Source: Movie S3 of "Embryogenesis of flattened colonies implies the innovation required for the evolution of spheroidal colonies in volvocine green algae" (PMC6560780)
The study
The authors follow embryogenesis in two volvocine green algae with flattened colonies, Gonium pectorale (16 cells) and Tetrabaena socialis (4 cells), by live light microscopy and by antibody staining of fixed samples, to compare how colonies take shape with what is known from relatives with spheroidal colonies.

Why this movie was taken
Other movies in the set are time-lapses of development inside the mother cell wall; this one is a light microscopy video of a G. pectorale daughter colony around hatching from that wall. No treatment is described and there is no fluorescent marker: the colours are those of the transmitted-light image. In this species the chloroplast is green, and the opposite, transparent end of each cell is the apical end, which bears the basal bodies and flagella. Single panel, played at 1x (real) speed. No clock is printed and the frame interval is not stated. Scale bar 10 µm.

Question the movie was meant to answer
What happens to the position, shape and cell arrangement of a daughter colony around hatching?

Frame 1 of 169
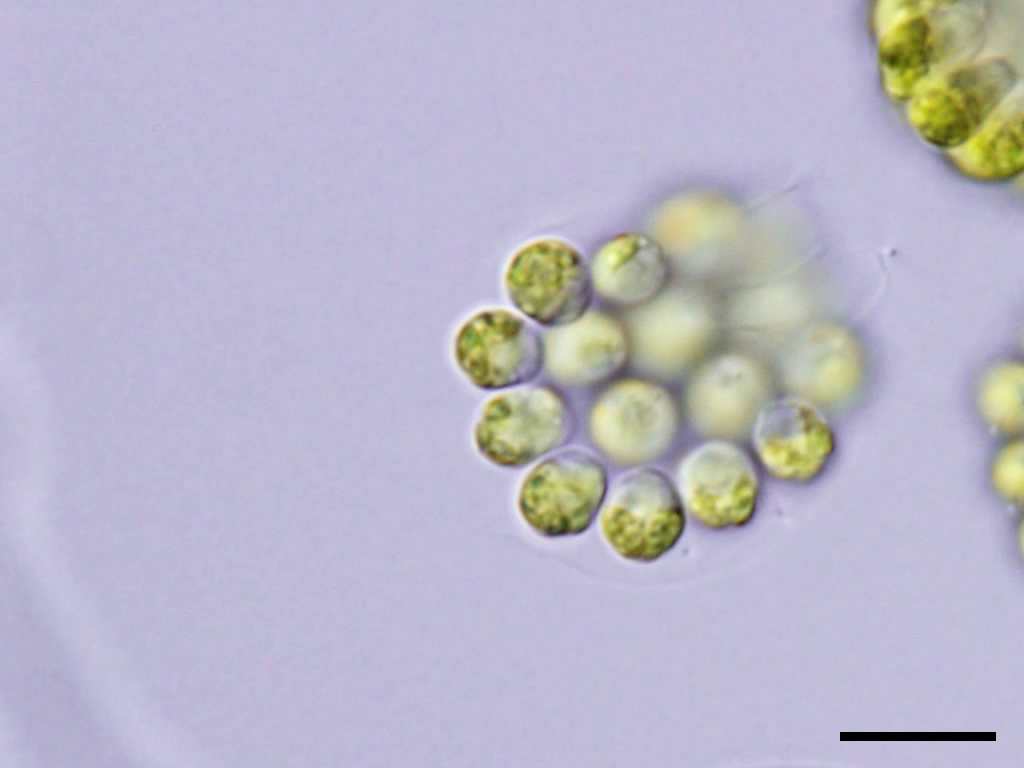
The system is a young *Gonium pectorale* colony, a clone of up to 16 *Chlamydomonas*-like cells made when one parental cell divides repeatedly inside its own wall. Each cell is polarised, with a chloroplast at the basal end and basal bodies and flagella at the clear apical end. In the adult, known from other work, four inner and twelve peripheral cells form a plate with all flagella on one side; the inner pairs row it forward and the outer pairs also spin it (PMC7616084). The embryo is described as a bowl with apical ends inside, later turning slightly convex (PMC5062935). A colony must therefore leave the mother wall with its cells attached and correctly oriented. The movie asks whether position, curvature and cell arrangement change at that release.

The daughter colony has finished dividing: about 15–16 separate, rounded cells, each roughly 5 µm across, sit in a compact cluster. Several peripheral cells keep their chloroplasts outward and their clear apical ends toward the interior, and the far cells lie well out of focus, so the sheet is probably a tilted bowl with apical ends facing its hollow. Fine flagella already extend from the far side. A faint arc just beyond the near peripheral cells is probably the mother wall, although daughter matrix could look similar, so this frame alone cannot settle whether hatching has begun.

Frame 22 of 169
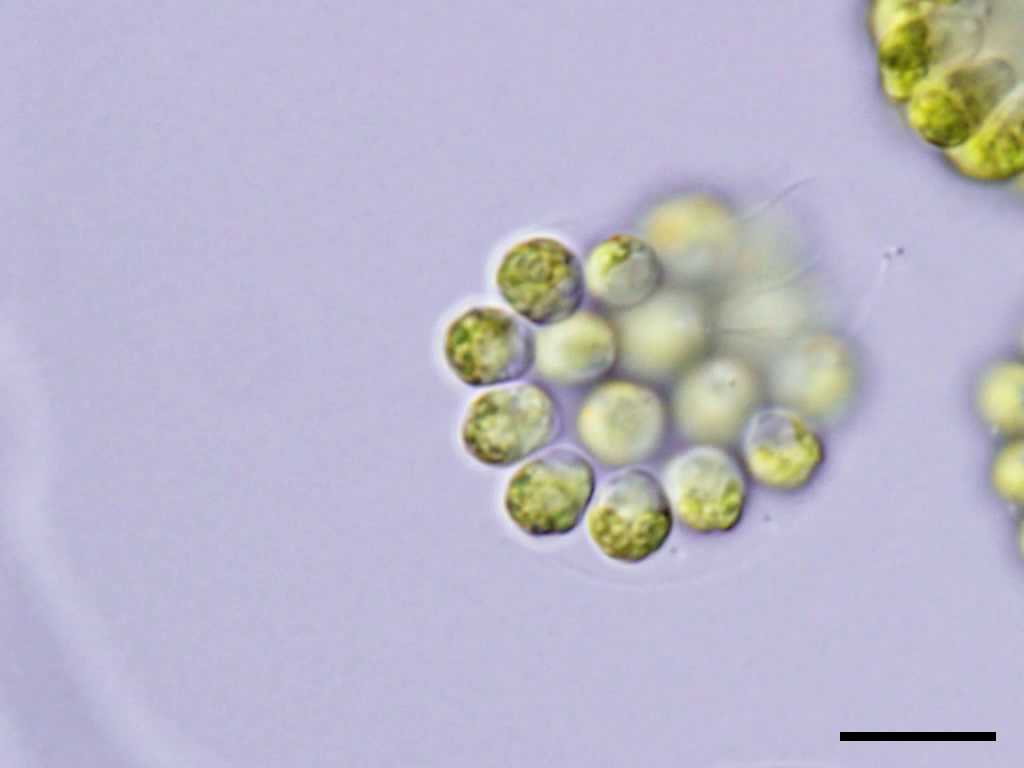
The daughter colony is being nudged as one mechanically joined unit. It drifts by a little under 1 µm and turns by a few degrees, while the neighbouring colonies stay put, so this is real motion of the colony and not of the stage. Cells keep the same neighbours and nearly the same spacing, and the peripheral chloroplasts still face outward, so whatever links the cells, probably young matrix and perhaps residual cell contacts, is transmitting the force without letting them slide past one another.

The fine flagella on the far side change posture as the colony moves, so weak or uncoordinated beating is a plausible motor; fluid flow or a push from an opening wall is also possible. Two specks just off the cell surfaces travel with the cells, which hints at a transparent layer around the colony. The faint arc does not travel with them: the nearest rim cell slides about 1 µm along it while the arc keeps its place. It is therefore probably a separate envelope, the mother wall, rather than the daughter's own matrix. No rupture or change in curvature is evident yet.

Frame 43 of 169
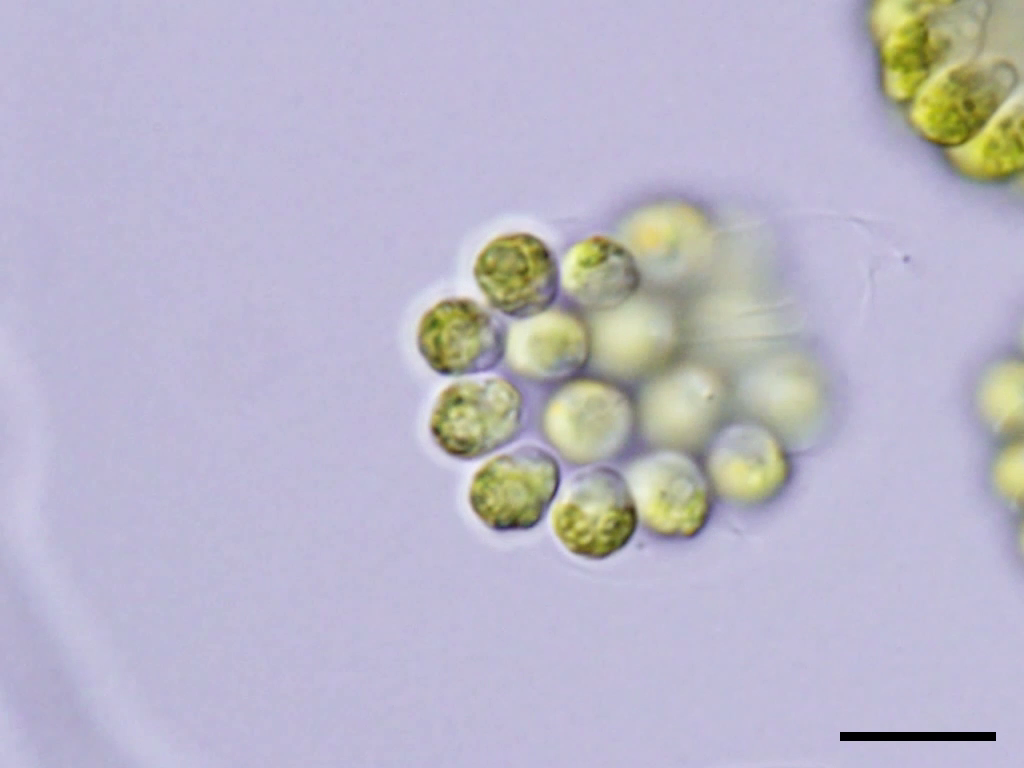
The daughter colony is still being carried as a single linked unit, and its movement is speeding up. It has shifted about 2 µm, with a large share of that near the end of the interval. The colony also turns by roughly 3–4° and tilts slightly: one peripheral cell slips out of focus while a far one comes nearer to it. Neighbours, spacing and cell polarity hold, so this looks like movement of the whole sheet, not bending.

Fine flagella or strands trail behind, and their speck-tipped end barely follows, so the gap from the cells widens. In swimming adults the flagellated face leads, so this is probably not normal swimming. Uncoordinated beating, flow or release from the wall could all drive it.

The specks beside the near cells roughly accompany them, but the faint arc beyond does not: the nearest rim cells have now slid a further 2 µm or so along it, and its near-side outline has scarcely shifted. That favours a colony slipping along the inside of its mother wall, with the specks probably held in the daughter's own surface layer. The opening itself is not seen.

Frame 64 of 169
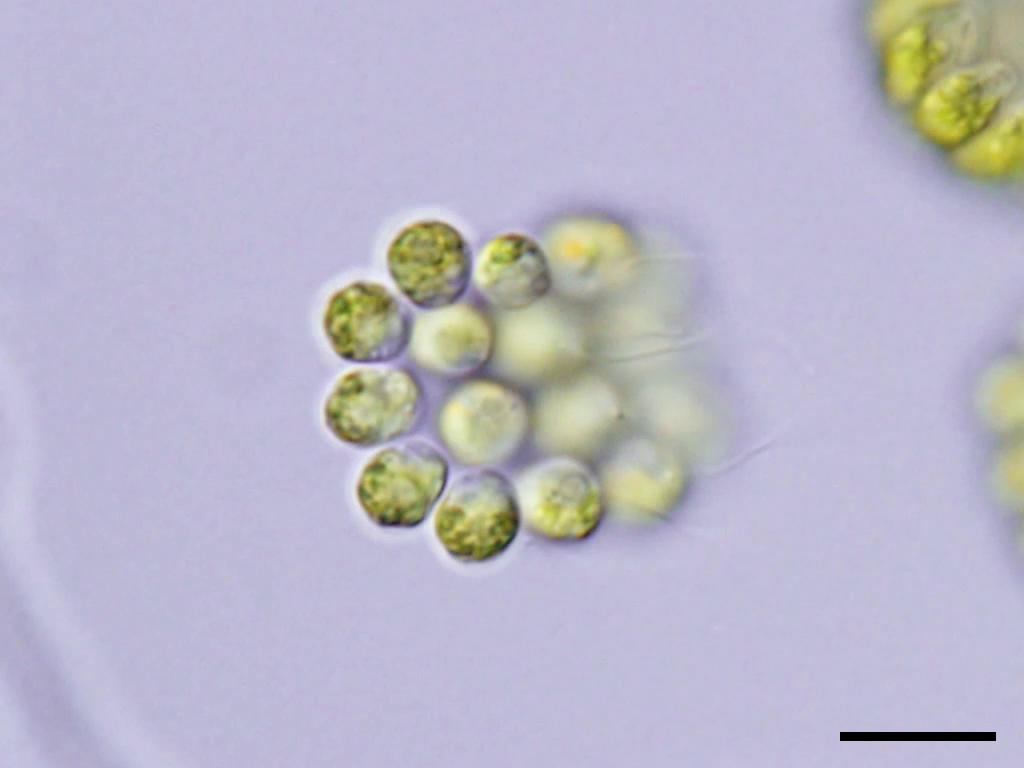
The daughter colony makes a distinct pulse of travel: it moves about 6–7 µm, more than a cell diameter and roughly three times its previous displacement, then slows markedly. It turns about 6–7° and tilts further, so the lower far rim cell blurs while the upper far one sharpens, showing an orange spot that is probably an eyespot. Cells keep their neighbours and spacing, so their links survive this motion and no clear change in curvature is evident.

Fine flagella travel with the cells and shift posture, but the speck-tipped strand stays put and fades from view. It is therefore probably not an attached flagellum; it could be a wall or matrix remnant, or debris.

Early in the pulse the faint arc is still in nearly its old place while the near cells run several micrometres along it, as expected if the colony is sliding out of its mother wall. The arc then fades. The neighbouring colonies also lose focus, so the plane of view has shifted, and the fading does not by itself mark the moment of release. A surge followed by slowing could reflect release of pressure or intermittent beating; wall rupture is not seen.

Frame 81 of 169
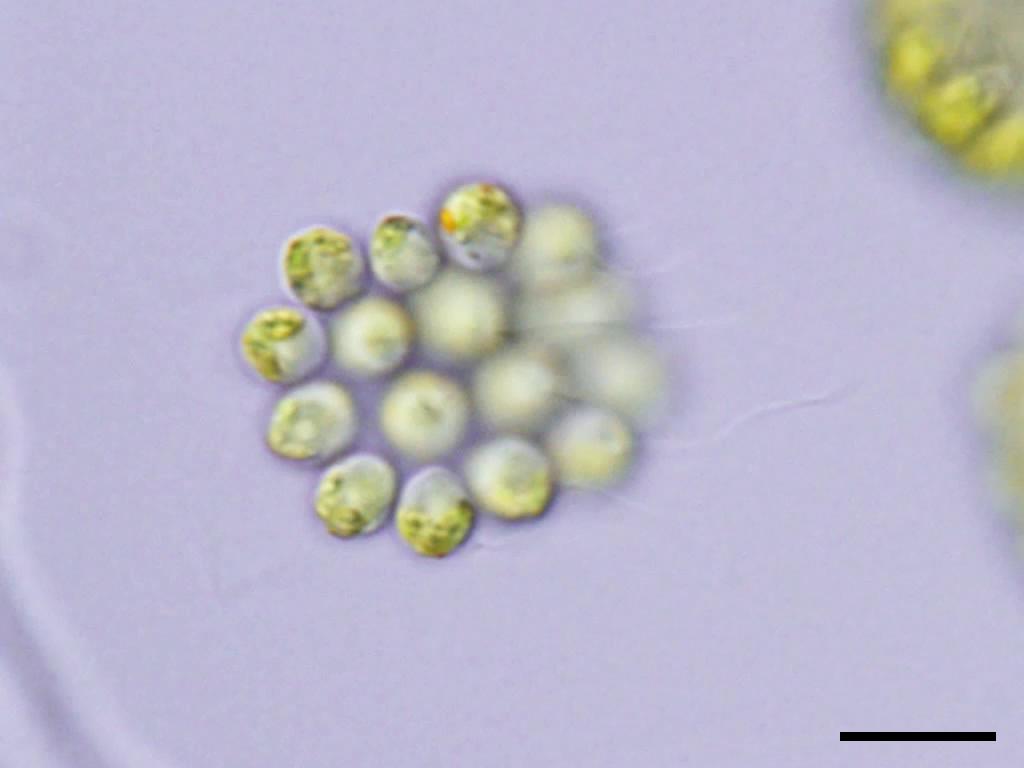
The colony is turning and translating as one linked body, with its movement picking up again after the pause. It first creeps about 1 µm, then accelerates, so its leading rim cell ends about 5 µm away. The eyespot-bearing side swings faster than the opposite rim, a turn of roughly 14°, mostly late in the interval.

All sixteen cells can now be resolved as four inner and twelve peripheral cells, the adult layout. Adjacent rim cells keep their spacing, but the distance from the rim cell beside the eyespot cell across to the opposite near rim grows by roughly 4–7%, while chords lying along the line of travel hardly change. Both ends of those wider chords are in or near focus before and after, so a slight opening of the bowl is possible, although tilt and the continuing focus shift also contribute. Several rim cells still keep clear apical ends inward, so the apical face is probably still concave.

A sinuous filament about 12 µm long, probably a flagellum, reshapes on the trailing side, and another faint one flickers beyond the near rim. Asymmetric beating would explain the turning, though flow remains possible. No wall arc is in view at this focus, so whether the trailing cells have cleared the wall cannot be told.

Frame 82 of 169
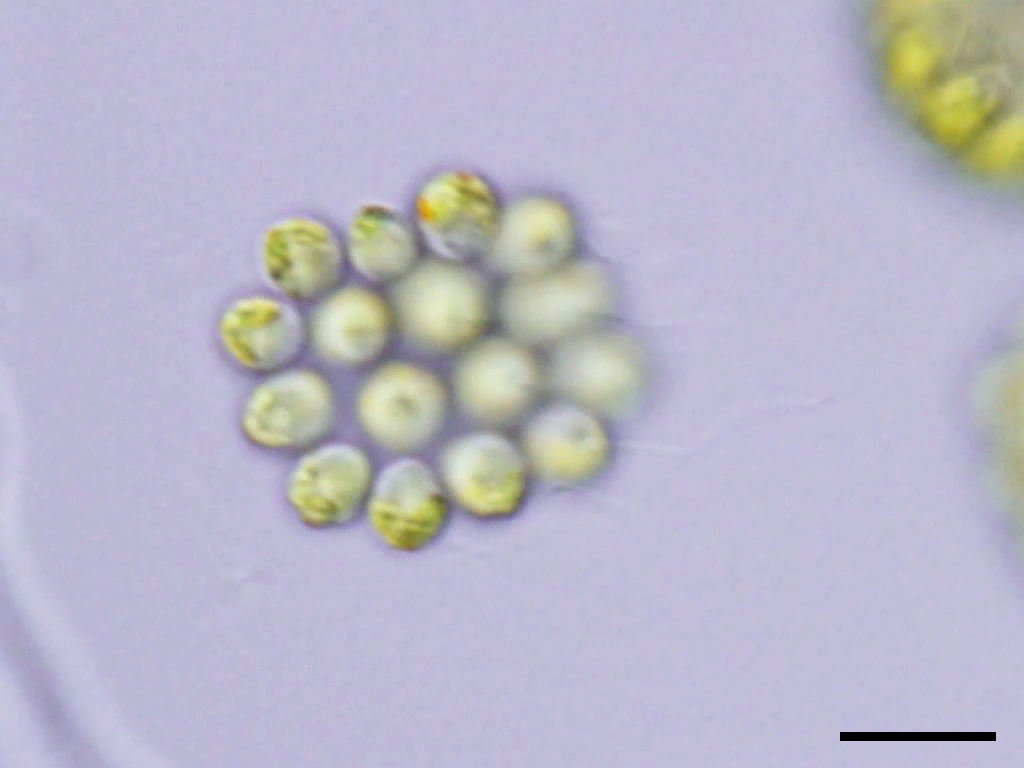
The colony is in the fast phase of its second pulse: its cells shift by about 1.4–1.8 µm in one frame, roughly a third of what the leading rim cell covered over the previous seventeen. At this size viscous drag stops a body almost at once, so something is driving it now, probably flagellar beating, though local flow is not excluded.

The turn reverses briefly. The rim opposite the eyespot cell now moves slightly farther than the eyespot cell, a swing back of about 1°, so the push has shifted across the colony. It also tilts: the trailing far rim cells sharpen while the leading rim stays in focus and the neighbouring colonies lose only a little more focus. Neighbours and inward-facing apical ends hold, so this is not evidence of flattening.

The sinuous filament on the trailing side follows at its near end, while its tip lags and its curve changes, supporting an attached flagellum. No wall is visible restraining the colony.

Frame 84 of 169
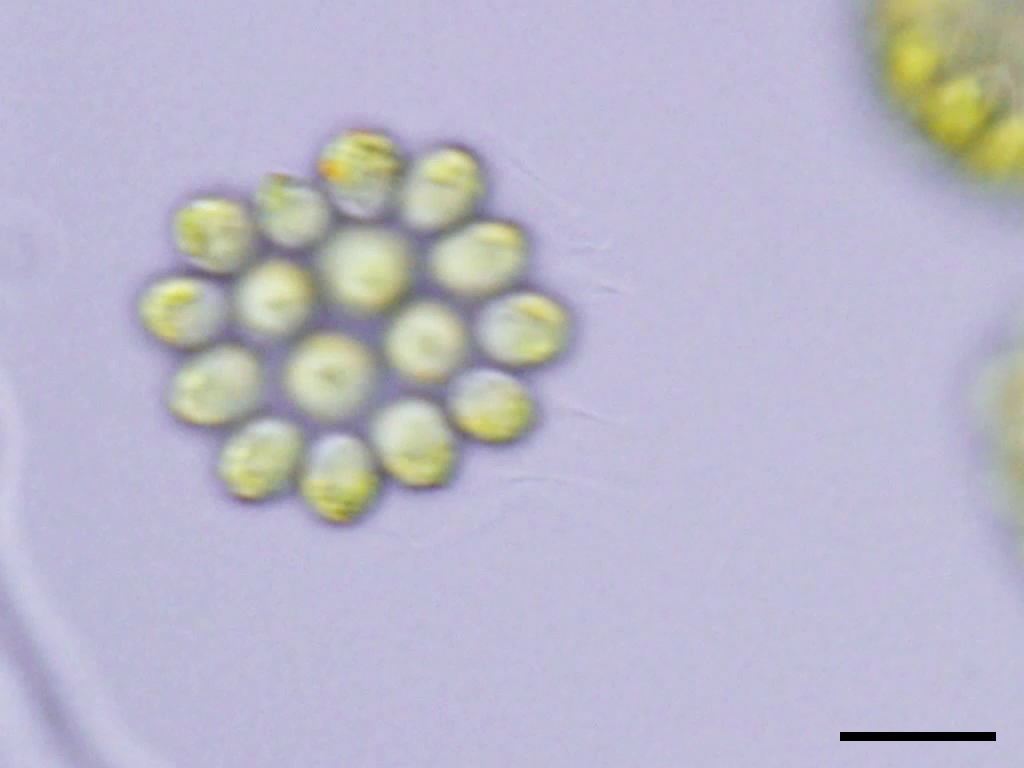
The daughter colony is still accelerating as one linked body, and it levels out as it goes. Its leading rim cell moves about 2.3 and then 2.9 µm per frame, while the eyespot side now moves farthest, a turn of roughly 3–5° that overrides the brief swing back and resumes the earlier sense. The neighbouring colonies are already blurred and lose only a little more focus, too little to explain the sudden sharpening of the far rim cells. The colony is therefore tilting, bringing nearly the whole rim to one depth.

That view strengthens the bowl reading: the four inner cells stay softer and look end-on, while nearly every rim cell, now including the far ones, has its chloroplast outward and clear apical end inward. The apical face is therefore probably still concave. Rim-to-rim distances change by up to about 5%, which tilt can explain, so flattening is not shown.

At least four fine filaments, probably flagella, stream past the trailing rim and change posture. Beating could drive this run, but drag could also sweep them back, so flow is not excluded.

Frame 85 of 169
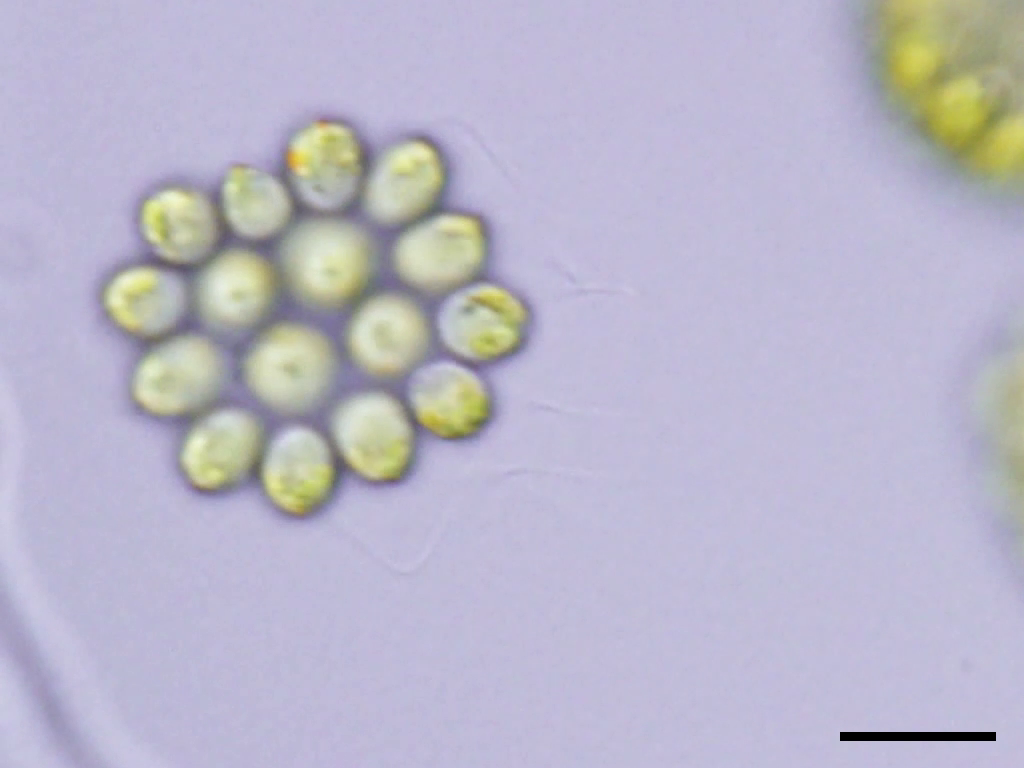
The daughter colony is still driven as one linked body, but it has stopped accelerating: its cells move about 2.3–2.8 µm, with the leading rim cell covering slightly less than the 2.9 µm of the frame before. The turn has also stopped building. The rim opposite the eyespot cell now moves slightly farther, a swing back of about 1°, so the thrust is probably shifting between sides.

Self-propulsion looks more likely here. Several trailing flagellar tips barely move while the cells advance, which bulk flow would not readily produce, and beside the near rim one filament is thrown into a deep bend, whereas passive drag should straighten it. These strokes look uneven, as expected if beating is not yet coordinated.

Rim cells sharpen further, still with clear apical ends inward, while the inner four stay soft and end-on. Rim diameters change by about 1% or less, so the probable bowl travels without measurable flattening.

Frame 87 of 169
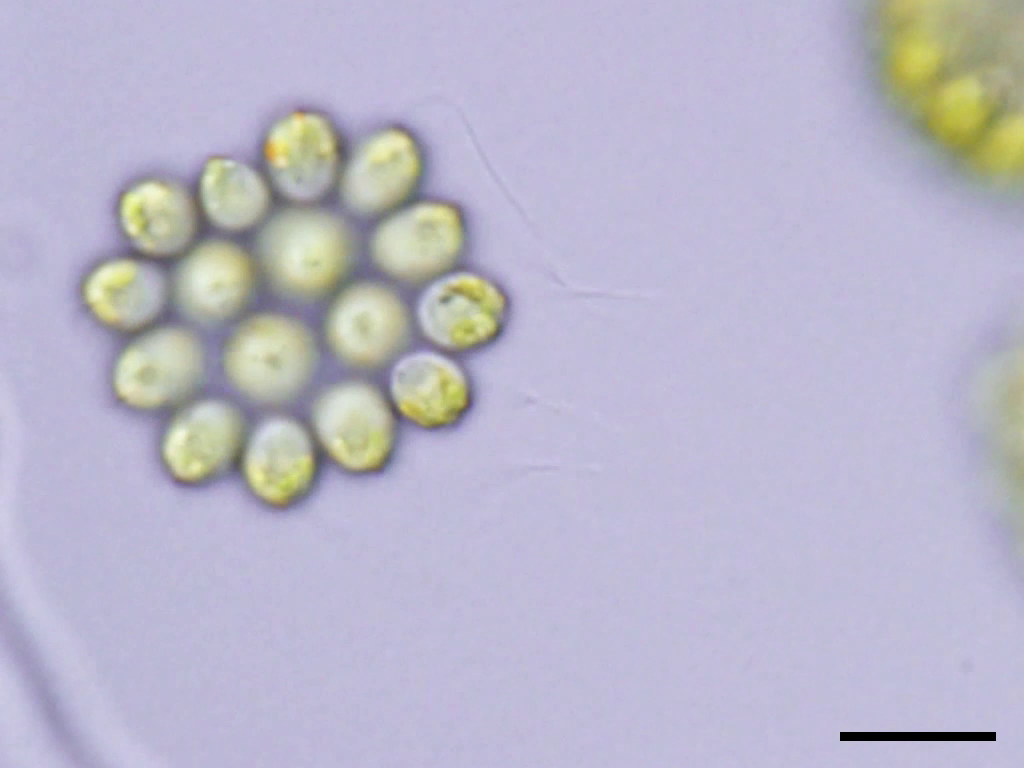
The colony is losing thrust, and its second pulse is fading. The frame between the last view and this one repeats its predecessor, so only one real step is recorded: the cells advance about 1.3–1.6 µm, against 2.3–2.8 µm in the step before, a loss of roughly 40% of the speed. At this size a colony cannot coast, so the driving force itself must have weakened by a similar share. The turn has almost stopped too, at about half a degree, so the remaining force is nearly balanced across the colony.

The flagella rearrange as the push weakens. The deeply bent filament beside the near rim is no longer visible, while on the eyespot side one or two filaments now trace an arch continuing into a long, gently curved line. Uneven strokes probably explain the surge and slowing, though a dying flow could also contribute and filaments can simply leave focus.

Cells keep their neighbours, and colony width and height change by only about 1%. Rim cells still face their apical ends inward, so neither loosening nor flattening accompanies the slowdown.

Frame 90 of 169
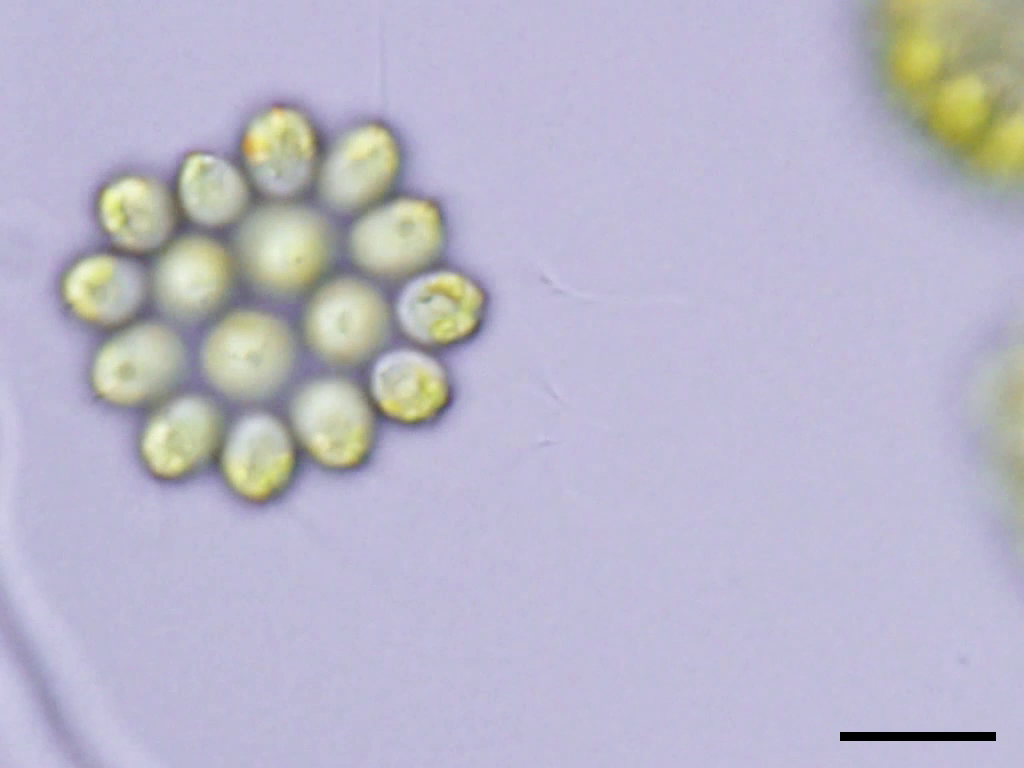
The second pulse is dying out gradually. The colony's cells move only about 1.4 µm over three frames, in steps shrinking from roughly 0.6 to 0.3 µm, and turn by less than about half a degree. Because the colony cannot coast, this decline tracks a falling net force, not a slow loss of momentum.

The flagella have not simply gone still. The arched filament beyond the eyespot side breaks up and nearly vanishes from view, then a straight one points directly away from that rim. The shorter trailing filaments also change angle and visible length. The flagella are therefore probably still beating, with their strokes largely cancelling across the colony. Some may be passing through the focal plane, and a fading flow remains possible.

The four inner and twelve rim cells keep their places. Overall dimensions change by under about 1%, and several rim cells still show clear apical ends inward, so the probable bowl persists without detectable flattening or loosening.

